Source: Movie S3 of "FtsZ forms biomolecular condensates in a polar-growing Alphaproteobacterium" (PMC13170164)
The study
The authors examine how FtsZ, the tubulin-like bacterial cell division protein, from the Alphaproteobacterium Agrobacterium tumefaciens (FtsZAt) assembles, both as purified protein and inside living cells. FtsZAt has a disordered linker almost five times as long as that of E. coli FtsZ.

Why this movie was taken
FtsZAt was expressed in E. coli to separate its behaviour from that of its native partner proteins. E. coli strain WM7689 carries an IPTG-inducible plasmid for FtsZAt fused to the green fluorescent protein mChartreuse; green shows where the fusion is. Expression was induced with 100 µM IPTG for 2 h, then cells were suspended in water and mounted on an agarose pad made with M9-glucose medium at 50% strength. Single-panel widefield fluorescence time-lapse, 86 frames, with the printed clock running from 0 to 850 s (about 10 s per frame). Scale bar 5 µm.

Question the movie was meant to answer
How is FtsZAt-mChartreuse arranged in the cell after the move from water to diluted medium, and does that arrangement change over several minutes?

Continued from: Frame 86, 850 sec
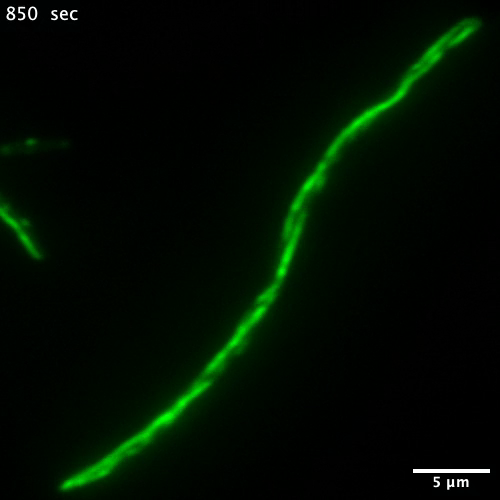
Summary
FtsZ polymerises with GTP into protofilaments that exchange subunits and can associate side by side. Here FtsZAt-mChartreuse assembles in an E. coli filament about 41 µm long, which probably failed to divide because the foreign protein interferes with host FtsZ. At 0 s the fusion sits in about 45 foci, many in staggered pairs. By 50-70 s these positions are linked by oblique strands; equally soft images at 10-20 s still show separate foci, so the change is real although defocus hides exactly when it began. Between about 90 and 280 s the strands become longer, smoother and more lengthwise, including parallel pairs near both poles. From about 300 s lengthwise alignment continues to increase, until about 670 s, while local connections keep changing: a gap near the lower pole refills by 390-450 s; a loop forms near mid-cell by 540-560 s and opens by 690-700 s, and one of its pieces joins the bar below, which itself splits from about 770 s. Remodelling slows: the pattern changes about as much between 170 and 320 s as between 320 and 670 s. By 850 s long, overlapping bundles dominate, with no dominant ring. Subunit exchange, annealing, sliding and lateral attraction could all contribute; the movie cannot separate them.

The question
FtsZAt-mChartreuse starts as discrete foci along the cell and becomes long, mostly lengthwise bundles, so its arrangement does change over several minutes. The movie answers this clearly for the main cell: compare 0 s with 90, 320, 670 and 770 s. The brighter neighbour also goes from foci to mainly one strand. The movie only partly answers how the change happens. Focus shifts blur the first minute and recur later, widefield imaging cannot resolve filaments within a bundle or their three-dimensional path, and some apparent joins were optical. Another movie of the study (Movie S2) shows an elongated cell whose foci stay separate for 18 minutes, so imaging alone need not cause bundling, but its conditions are not given here. With few cells and no known water control, the medium is not shown to be the trigger.

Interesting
1. The dimmest neighbouring cell keeps a focus and faint patches at 850 s, while brighter cells hold strands. Bundling may need a threshold FtsZAt concentration. Confidence is low: one cell, partly in view. Titrate IPTG and score structure against fluorescence per cell.

2. Paired strands near the upper pole stay distinct for minutes, while the gap in the lower-pole pair slowly weakens and the brighter neighbour's strands become mainly one by 600 s. Attachment to the envelope or exclusion by the nucleoid might hold some bundles apart. Host FtsZ could matter too: plant FtsZ2 forms long lengthwise filaments in E. coli, but only short ones when host FtsZ is depleted (PMC5471200). The persistence is fairly certain, the cause is not. Use three-dimensional super-resolution imaging with membrane and DNA stains, and repeat after depleting host FtsZ.

3. The main cell's signal lengthens by no more than about 0.5 µm in 14 minutes, although steady growth in glucose medium would probably add several micrometres. Bundling may therefore follow ionic or metabolic recovery without needing growth. Confidence is moderate, since no cell outline is shown. Add phase contrast, and compare salts alone, glucose alone and water, with a GTPase-defective FtsZAt to test turnover.

